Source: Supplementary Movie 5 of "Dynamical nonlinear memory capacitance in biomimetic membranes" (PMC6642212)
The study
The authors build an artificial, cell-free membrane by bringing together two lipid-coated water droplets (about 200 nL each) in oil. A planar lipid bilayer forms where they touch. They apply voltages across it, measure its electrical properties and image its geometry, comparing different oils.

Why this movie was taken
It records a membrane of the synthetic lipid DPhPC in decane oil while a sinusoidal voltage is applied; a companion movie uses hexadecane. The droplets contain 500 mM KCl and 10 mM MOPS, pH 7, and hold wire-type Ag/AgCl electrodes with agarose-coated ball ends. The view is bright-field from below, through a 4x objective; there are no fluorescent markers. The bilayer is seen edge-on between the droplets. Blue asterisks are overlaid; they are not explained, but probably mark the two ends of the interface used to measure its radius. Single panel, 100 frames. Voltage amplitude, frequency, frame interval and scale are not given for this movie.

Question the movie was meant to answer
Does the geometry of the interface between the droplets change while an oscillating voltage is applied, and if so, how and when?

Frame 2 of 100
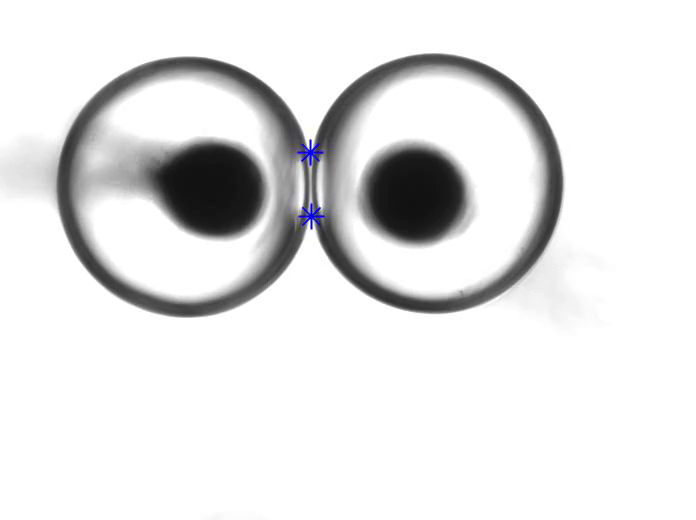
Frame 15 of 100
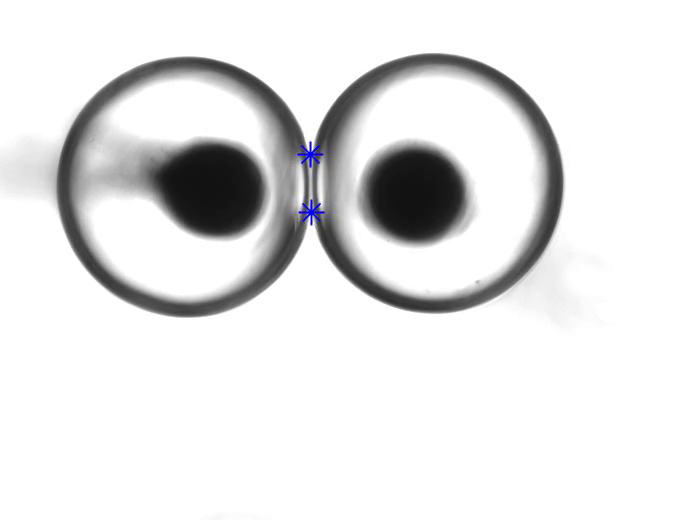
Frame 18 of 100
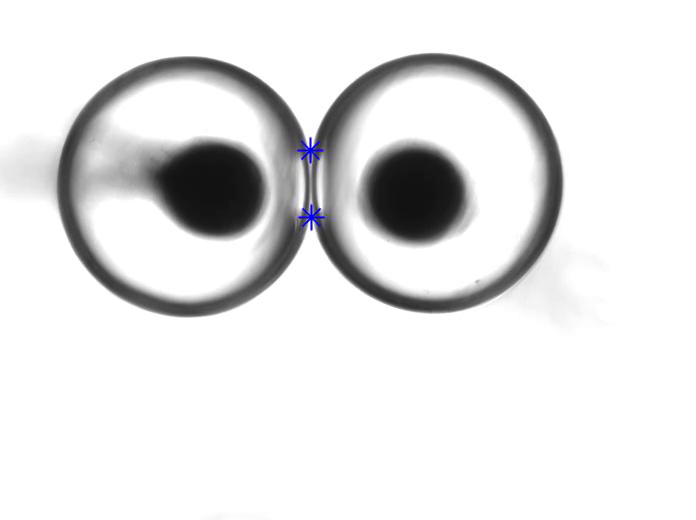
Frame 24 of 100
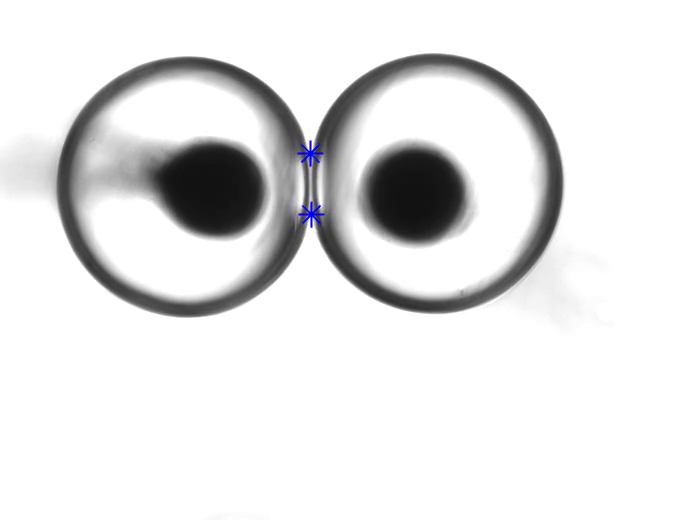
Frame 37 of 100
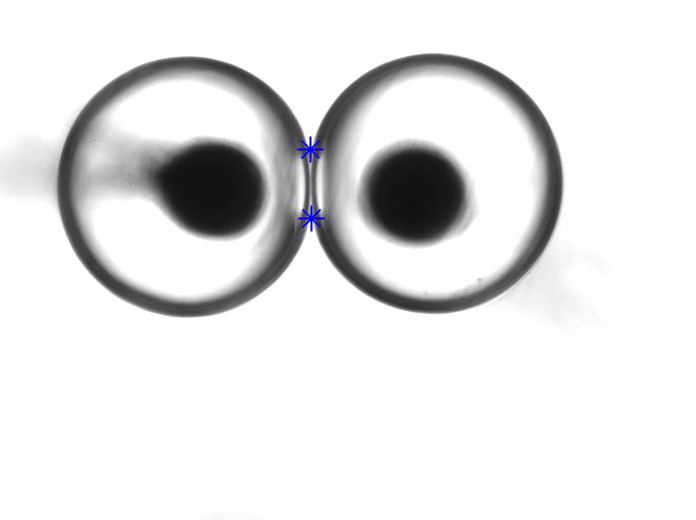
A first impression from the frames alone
At matched phase, the first visible cycle widens less than later ones, while the minima stay the same. Frames: image 10 (frame 2) should lie 1-2 images after a peak. Its marked contact is roughly 7-8% narrower than later images at the same phase (frames 40, 58, 91). Image 12 (frame 24) is also slightly narrower than its later counterparts. Early and late minima agree within a few per cent (frames 68 and 79 against frame 80). The early retreat is therefore gentler because it starts from a smaller peak, even allowing for sampling phase. Inference: the membrane's response to voltage may grow over several cycles while its unpowered width does not. This suggests a fast reversible rim response plus slower conditioning, such as decane leaving the bilayer and raising its capacitance, or lipid settling. A drive still ramping up is the simple alternative. A history-dependent peak with a fixed minimum is relevant to membrane memory.

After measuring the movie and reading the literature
First voltage swing widens the membrane contact less
In one membrane, just after the first voltage peak the contact between two droplets is about 5-6% narrower than at the same point of six later cycles, while the trough is the same within the noise; the paper already plots and models this start-up behaviour.

A voltage pulls the two droplets together and widens the membrane between them; the contact relaxes as the voltage passes zero. The first reader proposed that the first cycle widens less than later ones while the troughs agree. The movie cannot show this fully: images 2-9, with the first peak, are missing, and there is no voltage trace. What can be tested is one falling flank and one trough in one membrane.

The frames play in text-sorted file order, so images 1 and 10-18 are scattered among images 100-189. A drifting speck confirms this: it sits at x = 461-463 px in the early images and moves from 474 to 490 px through the late ones, and late drift extrapolates to within 3 px of the early positions.

In the right order, images 10-13 are on average 3.7 px (5.7%) narrower than a fit to later cycles predicts, below 6 of 6 later cycles at that phase. Two checks reduce this. Later peaks alternate with voltage polarity, and the three cycles of matching polarity are the lower ones, leaving about 2.9 px. Extrapolating slow drift leaves 3.0-3.3 px. The distance between outer droplet edges, which ignores the markers, has the same sign, but its deficit falls from 0.41 to 0.24 px with drift, close to the spread. The trough matches in time, and in width to within about 1 px.

The second claim, that the unpowered width stays fixed, cannot be separated from a smaller overall gain: both fit equally well. A generic simulation with a fast radius and slow thinning lifts peaks by 2-4 px and troughs by at most 1 px, so level troughs need no second mechanism.

The paper already contains the effect. Fig. 6d-f plots measured and modelled radius in decane with climbing peaks and nearly level troughs, Fig. 6g-i simulates slow thinning, and Fig. 2 shows the capacitance growing. Supplementary Figs 12 and 18 show capacitance troughs rising as well. The text describes a 2-20 s transient, and a voltage step gives fast and slow rates. Decane leaving the bilayer is the authors' own model, although thickness was simulated, not measured, during the drive.

One loose end is that the model seems to overshoot the first measured peaks at 0.17 Hz, and the authors concede that parameters may change early. The hexadecane movie was inconclusive. The nearest later paper finds longer-lasting memory in hexadecane but not decane. The finding is probably real, and ordinary.

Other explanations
1. Slow wetting, rim or lipid adjustment, or changing oil drag at start-up, without thinning: about 20%. For: the model overshoots the first measured peaks; the supplement concedes changing parameters. Against: capacitance also grows over many cycles (Fig. 2; Supplementary Fig. 18). May act together with thinning.
2. Slow drift of droplets or focus plus the alternation between polarities, giving an apparent deficit: about 10%. For: both shrink it, and the edge measure falls to 0.24 px. Against: the marker deficit stays at -3.0 to -3.3 px with both allowed for.
3. Drive still ramping or starting late: about 5%. No voltage trace exists to test it. Against: the trough keeps time with later cycles.
4. Order or phase error: about 3%. Against: speck clock, trough timing, poor shift-only fits.
5. Marker placement error: about 2%. Individual markers do fail (frames 57, 64), but the edge measure has the same sign.

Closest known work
PMC6642212 (source, opened) is the nearest: same lipid, oil and type of drive; plots the growing radius peaks with level troughs and models them by electrowetting plus slower thinning. What is left: only the possible excess of the first-cycle deficit over the model, and the shuffled movie order. PMC9897439 (opened): training by repeated sine voltage of DPhPC in hexadecane gives changes over minutes to hours, ascribed to charge asymmetry and headgroups, and absent in decane; a different, slower memory. PMC9861822 (not opened; search entry only): equivalent circuit for bilayer memcapacitance hysteresis.

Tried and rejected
Reading the movie in file order (spurious collapses). Orders 0-99 and 1-100, rejected by the speck jump. Gap width at fixed rows: the script failed on saturated pixels and was not used. Pixel similarity outside the contact: does not discriminate orders. Hexadecane movie: inconclusive. One-variable start-up from rest: too small. Separating a fixed trough from a common gain: not possible with these data.

